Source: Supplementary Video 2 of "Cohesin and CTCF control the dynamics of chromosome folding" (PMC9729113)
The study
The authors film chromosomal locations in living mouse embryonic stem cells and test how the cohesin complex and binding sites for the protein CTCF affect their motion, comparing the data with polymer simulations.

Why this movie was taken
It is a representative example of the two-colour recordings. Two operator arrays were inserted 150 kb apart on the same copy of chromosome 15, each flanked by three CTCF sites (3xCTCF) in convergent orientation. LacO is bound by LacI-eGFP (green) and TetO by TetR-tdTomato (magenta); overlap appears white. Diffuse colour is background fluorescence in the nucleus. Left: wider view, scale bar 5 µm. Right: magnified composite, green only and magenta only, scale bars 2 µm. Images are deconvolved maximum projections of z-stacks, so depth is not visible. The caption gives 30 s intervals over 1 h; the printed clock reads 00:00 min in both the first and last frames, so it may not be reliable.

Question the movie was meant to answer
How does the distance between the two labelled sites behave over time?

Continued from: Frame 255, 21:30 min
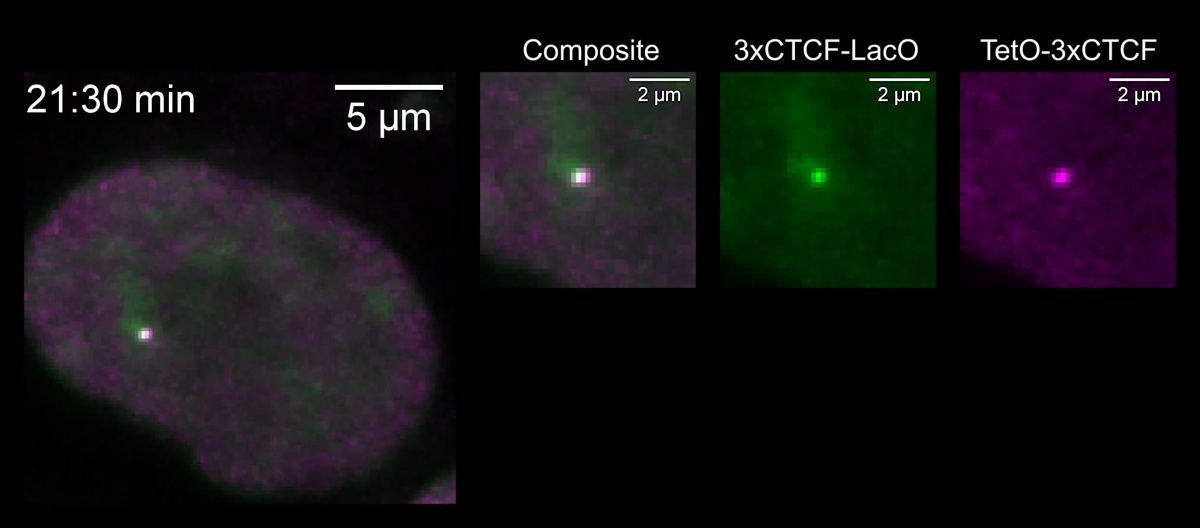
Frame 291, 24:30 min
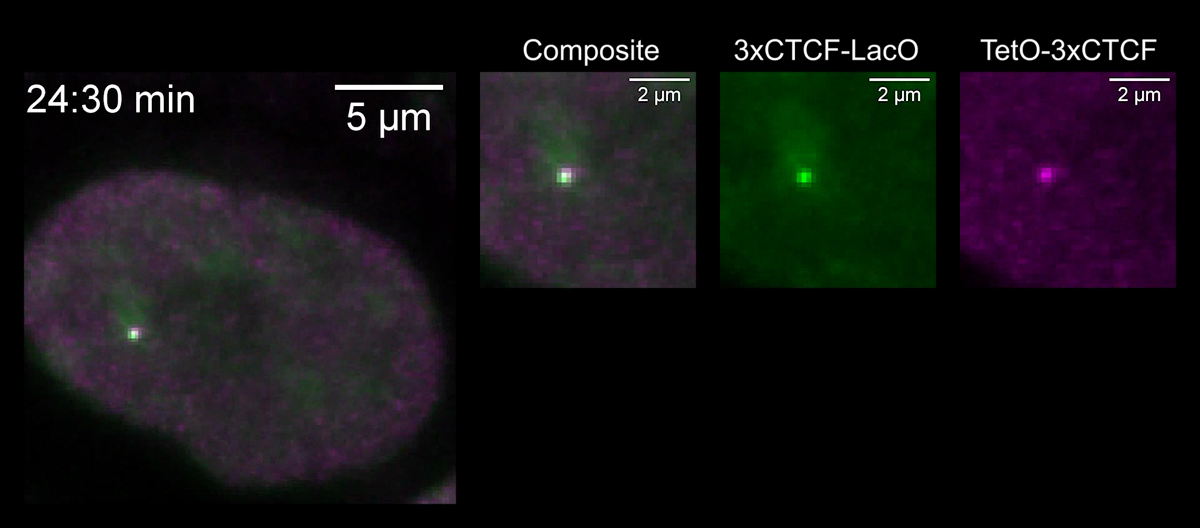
The 150 kb segment stays compact. From 21:30 to 24:30 the LacO and TetO foci overlap in every view, almost coinciding at 23:00-23:30 and otherwise about 0.1 µm apart. The TetO offset again turns without growing, as expected if flexible chromatin swings around a close pair.

The arrays travel together by about 0.5 µm toward the nearest nuclear edge, in unequal steps, with a pause around 23:30 and one of the larger steps after 24:00. The LacI-eGFP-rich patch shifts the same way by less, and the near edge appears to move outward too. The far edge also ends slightly further out, while the upper edge sinks by about 0.3 µm. The nucleus is therefore probably flattening and lengthening, perhaps under cytoskeletal forces, so deformation rather than simple drift may carry this region along.

Proximity surviving that deformation fits a cohesin loop held at CTCF, but a strain spread over the whole nucleus would hardly stretch so short a segment, so this is a weak test of looping.

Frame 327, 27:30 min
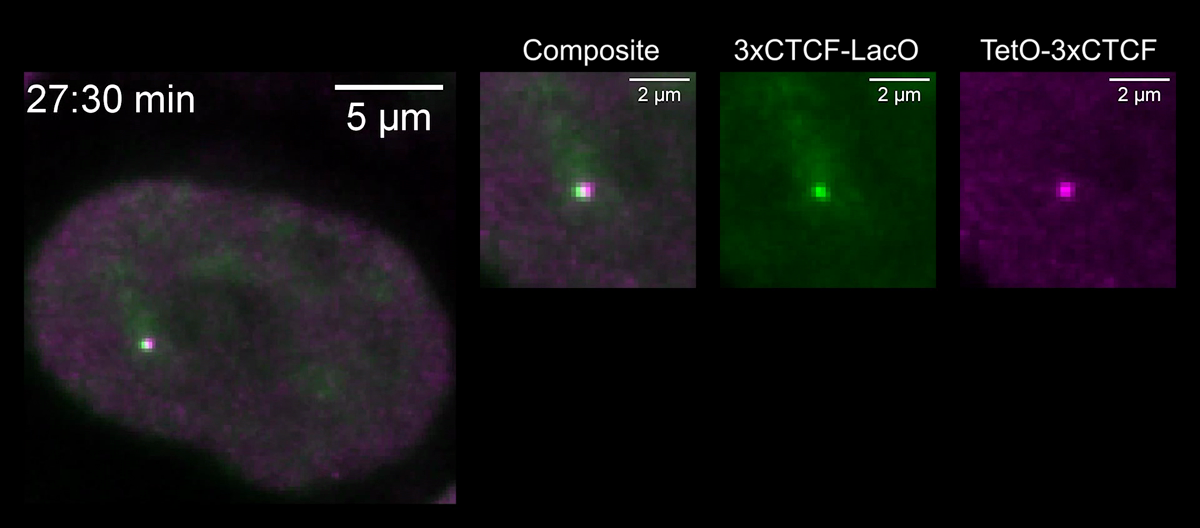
The 150 kb segment is still compact as its region of the nucleus shifts again. LacO and TetO overlap in every view, almost coincident at 26:30, then about 0.2 µm apart at 27:30 with TetO on the side toward the nuclear interior. That gap opens within 30 seconds and is smaller than the excursion at 17:00 that closed again, so flexible chromatin swinging near a close pair explains it as well as an early opening would.

The arrays travel together by about 0.7 µm, with larger steps near the start and end and a slight reversal at 27:00. The upper and upper near-side edges move inward while the far edge and the border nearest the locus move or stay outward. The whole nucleus therefore appears to shift in the same direction as the pair, and probably carries it most of the way.

The LacI-eGFP-rich patch now trails behind the locus as a longer, thinner band, suggesting local deformation or rotation as well. Continued proximity fits one cohesin-held loop or successive loops.

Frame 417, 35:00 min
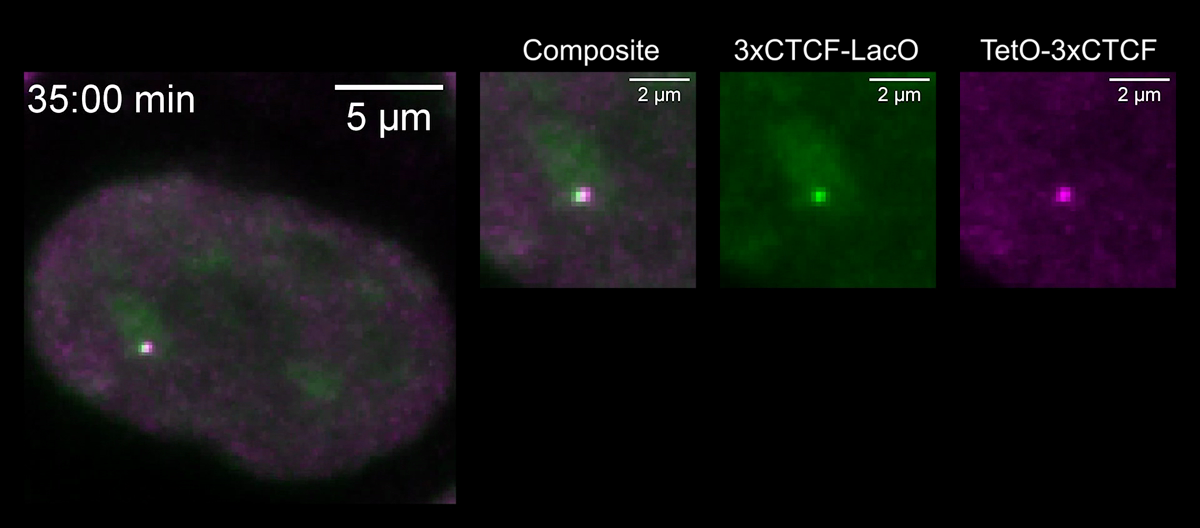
The 150 kb segment is still compact at 35 minutes, so the small gap at 27:30 was not the start of opening. LacO and TetO overlap in every view and stay within about 0.2 µm. TetO always lies toward the nuclear interior, so part of this offset could be channel misregistration rather than chromatin swinging.

The pair makes its largest shared excursions so far, with little net displacement by 35:00. It moves about 0.6 µm toward the interior by 30:00, partly returns, then jumps about 0.6 µm back toward the near nuclear edge in the 30 seconds to 31:30 and 0.4 µm inward again by 32:00. In those last two steps the LacI-eGFP-rich patch moves the same way by a little over half as much, and the far part of the nucleus by less still. Motion of the surrounding chromatin therefore probably adds to a smaller nuclear movement. The returns fit motion within a confined region, and the ends stay about 0.15 µm apart throughout, as expected if the short segment is carried as one unit.

The patch is again broad beside the locus, so its thin shape at 27:30 did not last; rotation, deformation or focus could explain it. Such long proximity fits a long-lived cohesin loop, but successive loops with brief unsampled openings remain plausible.

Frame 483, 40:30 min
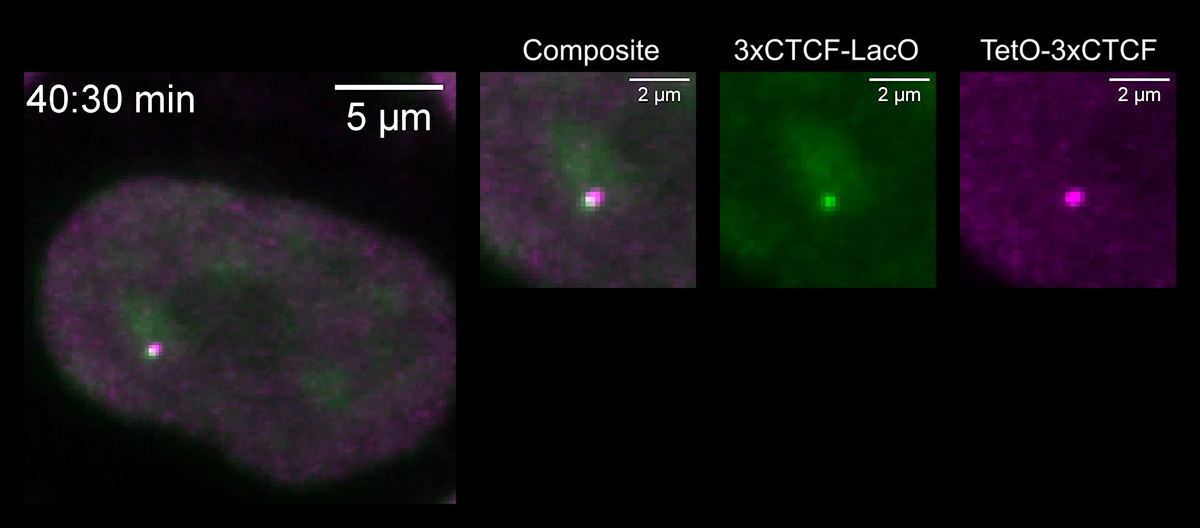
The 150 kb segment is still compact at 40:30, and its ends change their arrangement without parting. The LacO-TetO gap reaches about 0.2 µm at 36:00-36:30, and the foci nearly coincide at 37:00-37:30. By 39:30 TetO lies about 0.25 µm away, toward the nuclear interior, and roughly 0.2 µm remains at 40:30. The foci still overlap and the gap is smaller than the one at 17:00, so it fits flexible chromatin swinging beside a loop base as well as early loosening. A constant channel misregistration could supply a baseline of about 0.1 µm, since TetO so often lies on this side, but it cannot explain an offset that both shrinks and turns.

The arrays travel together by about 0.35-0.4 µm toward the interior, wavering by 0.1-0.3 µm on the way. The near nuclear edge and the LacI-eGFP-rich patch shift the same way, the edge mostly after 39:30, so the nucleus probably carries the locus as it moves or deforms. Another labelled nucleus probably lies at the edge of the view, so crowding by neighbours could contribute.

Sustained proximity still fits a cohesin-held loop or successive loops.

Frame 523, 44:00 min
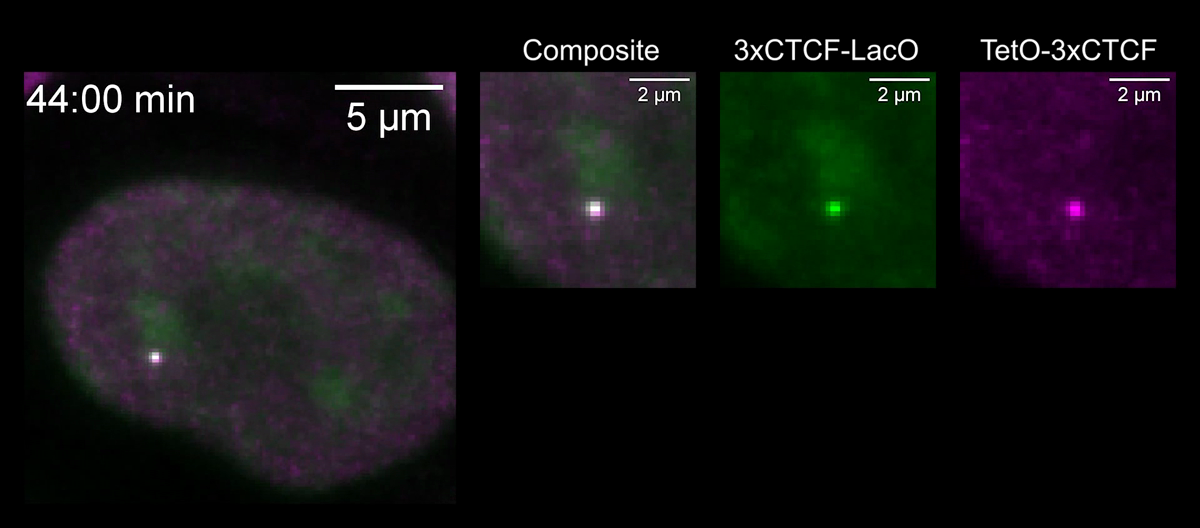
The 150 kb segment draws its ends back together, so the offset at 40:30 was another reversible fluctuation rather than early loosening. The gap between LacO and TetO is still about 0.2 µm at 41:00, falls to 0.1-0.15 µm by 41:30, hovers there until 43:00 with TetO mostly to one side, and is barely resolvable by 43:30-44:00. The TetO focus, broad at 40:30, is more compact from 41:00. The array may have been briefly extended or moving during the z-stack, so part of that earlier offset could reflect its shape.

The arrays jiggle together by about 0.2 µm until 43:30, then step roughly 0.4 µm. The LacI-eGFP-rich patch, the far part of the nucleus and the near nuclear edge all shift the same way by similar amounts, so nuclear movement probably accounts for most of this step.

Repeated return to near coincidence suggests that something restores proximity. A CTCF-anchored cohesin loop would do this, as would repeated extrusion or simply the elasticity of compact chromatin.

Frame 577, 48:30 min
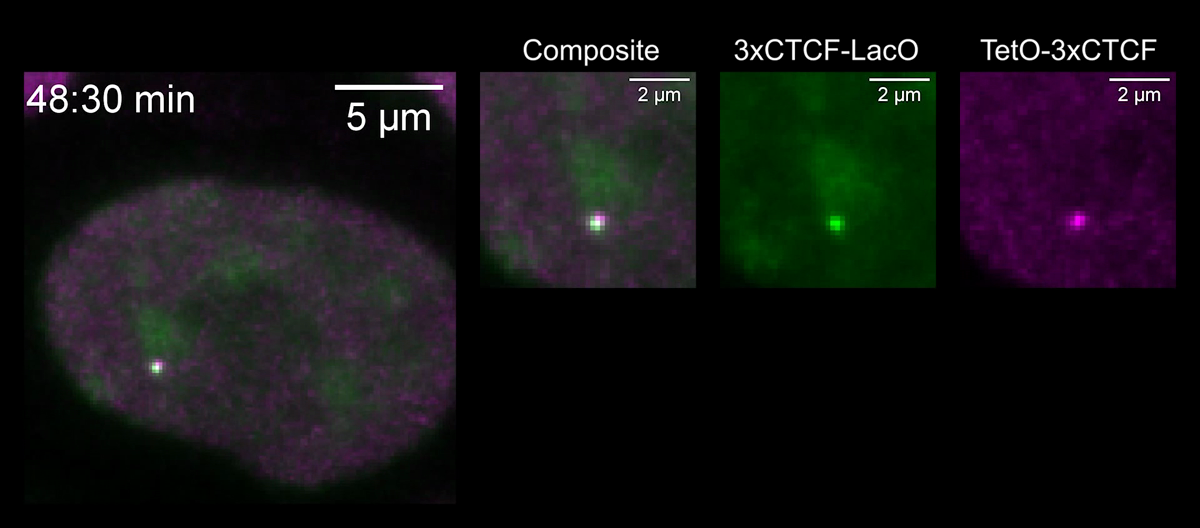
The 150 kb segment stays compact through 48:30, in its longest spell of near coincidence since about 23:00-27:00. The LacO and TetO foci overlap in every view: the gap is about 0.1 µm at 44:30, stays below that from 45:00 to 48:00, smallest at 47:00-47:30, and is back near 0.1 µm at 48:30. The offset turns without growing, so nothing suggests release of a loop.

The pair jiggles by about 0.2 µm until 47:30, then moves together by roughly 0.4 µm toward the near nuclear border. The LacI-eGFP-rich patch follows by much less and the border hardly shifts, so local chromatin motion probably carries the locus most of the way.

Both foci dim by 47:30 and recover by 48:30, more likely a focus fluctuation than both repressors leaving and rebinding.

At this age, successive cohesin loops with unresolved brief openings are at least as plausible as one exceptionally long-lived loop.

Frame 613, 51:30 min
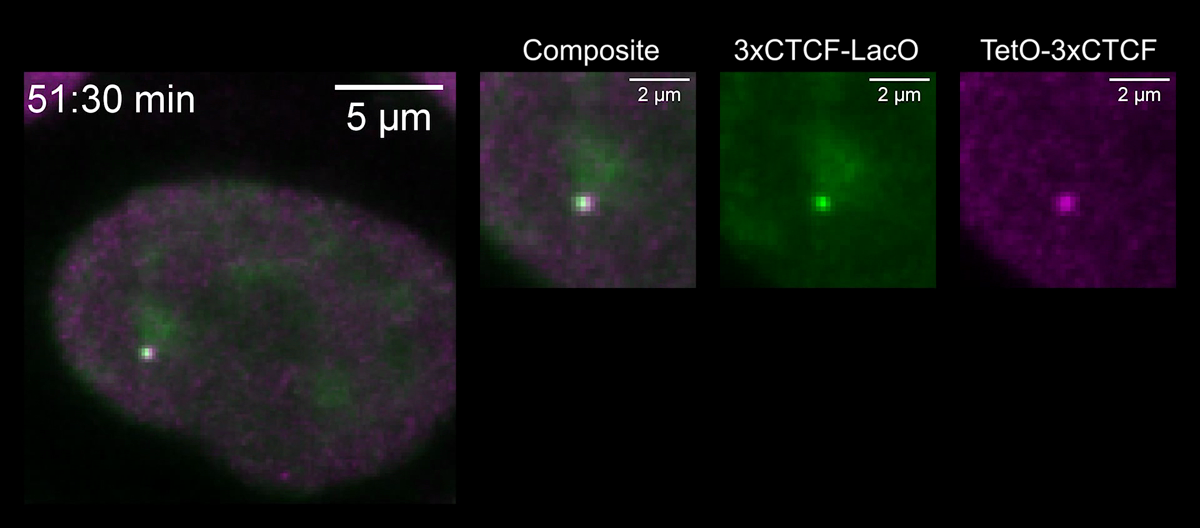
The 150 kb segment remains compact through 51:30, although its TetO end briefly changes shape. LacO and TetO overlap in every view, about 0.1-0.15 µm apart, with TetO on the side toward the nuclear interior. At 49:30 the TetO focus stretches away from LacO. A short TetO tail still points away at 50:00, at a different angle, and by 50:30 the focus is compact again. Two consecutive views make background less likely than for the tail at 14:30, so the array may have extended or moved during the z-stack. Its main peak stays beside LacO, so this is not loop opening.

The arrays travel together in an abrupt out-and-back movement: about 0.45 µm toward the interior by 50:00, then about 0.6 µm back by 50:30, with further drift toward the narrowing end of the nucleus by 51:30. The LacI-eGFP-rich patch makes only a third to a half of these steps and the far part of the nucleus hardly moves, so chromatin around the locus probably moves within the nucleus. The tail at 50:00 accompanies one of the large steps, which favours motion during the stack.

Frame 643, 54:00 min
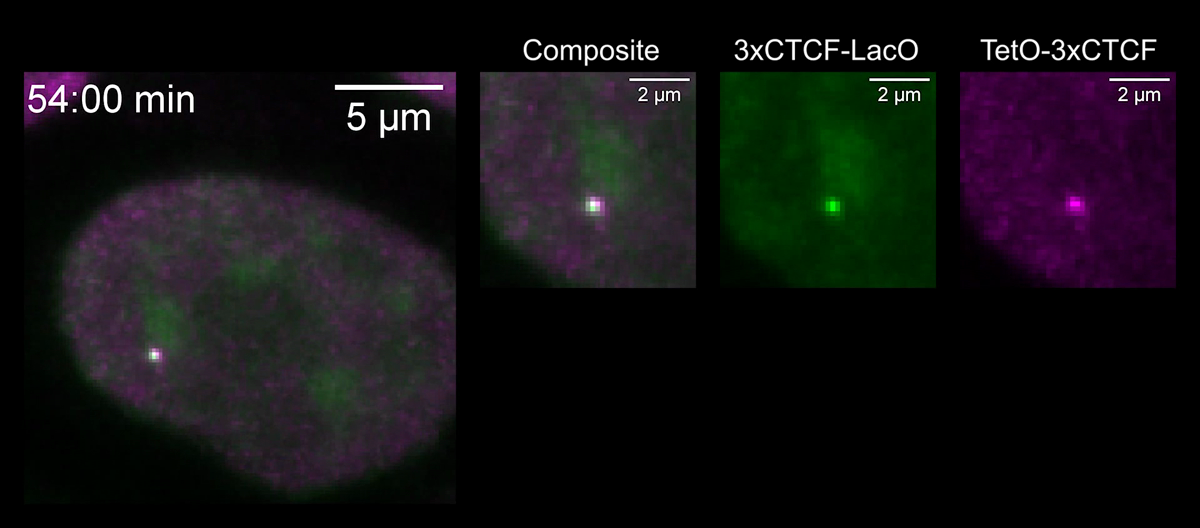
The 150 kb segment stays compact through 54:00, its ends still jostling around near coincidence. LacO and TetO overlap in every view. TetO swings to about 0.2 µm on the interior side of LacO at 52:30, nearly coincides with it at 53:00, and lies roughly 0.1-0.15 µm away afterwards. The reversal within 30 seconds fits flexible chromatin swinging beside a close pair, not release of a loop.

The arrays step together by about 0.35 µm toward the nuclear interior by 52:00, then waver back and forth by 0.15-0.3 µm with little further net movement. The near nuclear border is almost still during that step and moves inward by about 0.3 µm mainly at 54:00, when the locus hardly follows. Regional chromatin motion is therefore probably the main cause of the step, rather than the nucleus carrying the locus along.

Proximity after almost an hour still fits successive cohesin loops or one exceptionally stable loop; compact chromatin without a completed loop also remains possible.

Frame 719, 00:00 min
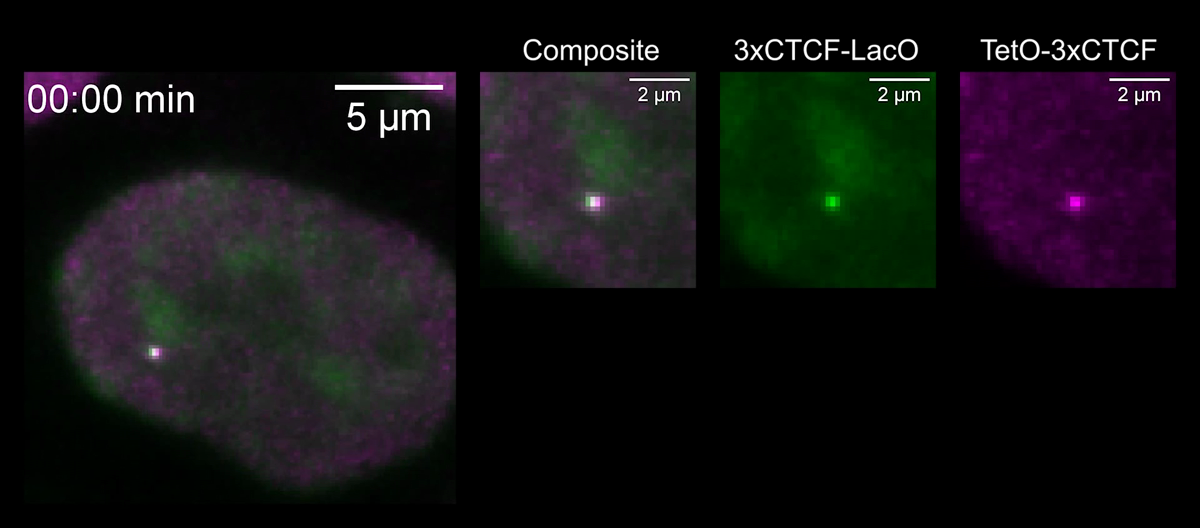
The 150 kb segment ends the hour as compact as it began; the clock reaches 59:30 and then rolls over at 60 minutes. LacO and TetO nearly coincide at 54:30 and again at 56:00-57:00. TetO then swings just under 0.2 µm toward the nuclear interior by 59:00, but the gap narrows to about 0.1 µm in the last view, so this is another small fluctuation, not opening.

The arrays waver and drift together by about 0.4 µm until 58:00, then jump back about 0.6 µm within 30 seconds at 58:30, leaving little net displacement. The LacI-eGFP-rich patch shifts the same way by about two thirds as much and the far part of the nucleus by much less. The nucleus or its near side therefore probably contributes, with chromatin around the locus moving further.

Across the hour, the locus travels widely while its ends separate beyond 0.25 µm only once, apart from the unreadable 06:30 view. Such persistence fits cohesin loops at convergent CTCF sites, probably renewed in succession. One cell without a CTCF- or cohesin-depleted comparison cannot exclude compact, unlooped chromatin.

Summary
Two repressor-bound arrays mark the ends of a 150 kb stretch of chromosome 15, so their separation reports its folding. In other work, cohesin extrudes loops and stalls at convergent CTCF sites, holding such ends together until it releases or CTCF unbinds. Here the segment starts compact at 00:00, with LacI-eGFP and TetR-tdTomato foci nearly coincident, and stays compact for the hour. The ends mostly jostle within about 0.2 µm. The widest gap, about 0.3 µm at 17:00, closes by 17:30; smaller excursions to 0.2-0.25 µm at 10:00, 20:30, 36:30 and 39:30-41:00 also reverse, and the closest spells are 23:00-27:00 and 45:00-48:00. At 06:30 both foci fade with the nucleoplasm and return by 07:00, probably a focus lapse. Meanwhile the locus travels further than its ends separate, with shared 30-second steps of about 0.45 µm at 09:00 and about 0.6 µm at 31:30, 50:30 and 58:30. Part of this is nuclear movement or deformation, part probably local chromatin motion. At the last 00:00, which follows 59:30, the ends nearly coincide.

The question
The projected distance fluctuates around a small value without sustained opening: its median is about 0.12 µm, nine views in ten lie below about 0.19 µm, and only 17:00 exceeds 0.25 µm. TetO lies about 0.1 µm to the same side of LacO on average, so part of this may be channel misregistration. The movie answers the question clearly for this one locus in projection, but only partly for true 3D distance. Near coincidence at 16:00-16:30, the gap at 17:00 and its closure at 17:30 show the range best. Depth, 30-second sampling and the lost view at 06:30 limit the record. In the study's companion movie, one cell without the CTCF sites has a median of about 0.2 µm and one depleted of RAD21 about 0.3 µm, with stretches of 0.4-0.6 µm, so lasting opening can be seen by this method. Single cells cannot give the cause: one long-lived loop, successive loops, ongoing extrusion and compact unlooped chromatin all remain possible. For a strong synthetic 150 kb domain in such cells, the fully closed loop was estimated to exist only 20-31% of the time (PMC12695666), so compactness all hour need not mean one closed loop. Many cells per condition are needed.

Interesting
1. The locus stays beside one LacI-eGFP-rich patch although both move over a micrometre by the end, much as the whole nucleus does. The patch could be a nucleolus, perhaps reflecting ribosomal genes on chromosome 15 (PMC6410149), or heterochromatin; it is not poor in TetR-tdTomato, whereas a nearby central region is poor in both repressors and is another nucleolus candidate. The association is clear in projection; the identity is a guess. A nucleolar marker with 3D distances, plus rDNA FISH to check this chromosome, would test it.

2. The TetO focus sometimes stretches or grows a tail (14:30, 40:30, 49:30-50:00) while LacO stays compact. The array could be briefly extended, for example by transcription or passing cohesin, but motion during the z-stack is at least as likely, especially at 50:00, when the locus also makes a large step. Confidence is low. Faster single-plane imaging, swapped fluorophores and cohesin depletion would separate these.

3. The arrays make shared steps of 0.4-0.6 µm that the neighbouring patch follows only in part and the far nucleus less (12:00, 31:30, 50:00-50:30). Regional chromatin may move coherently, perhaps through active forces. Confidence is moderate, because rotation and deformation are not fully excluded. Extra chromatin landmarks would remove them; ATP depletion or transcription inhibition would test active driving.

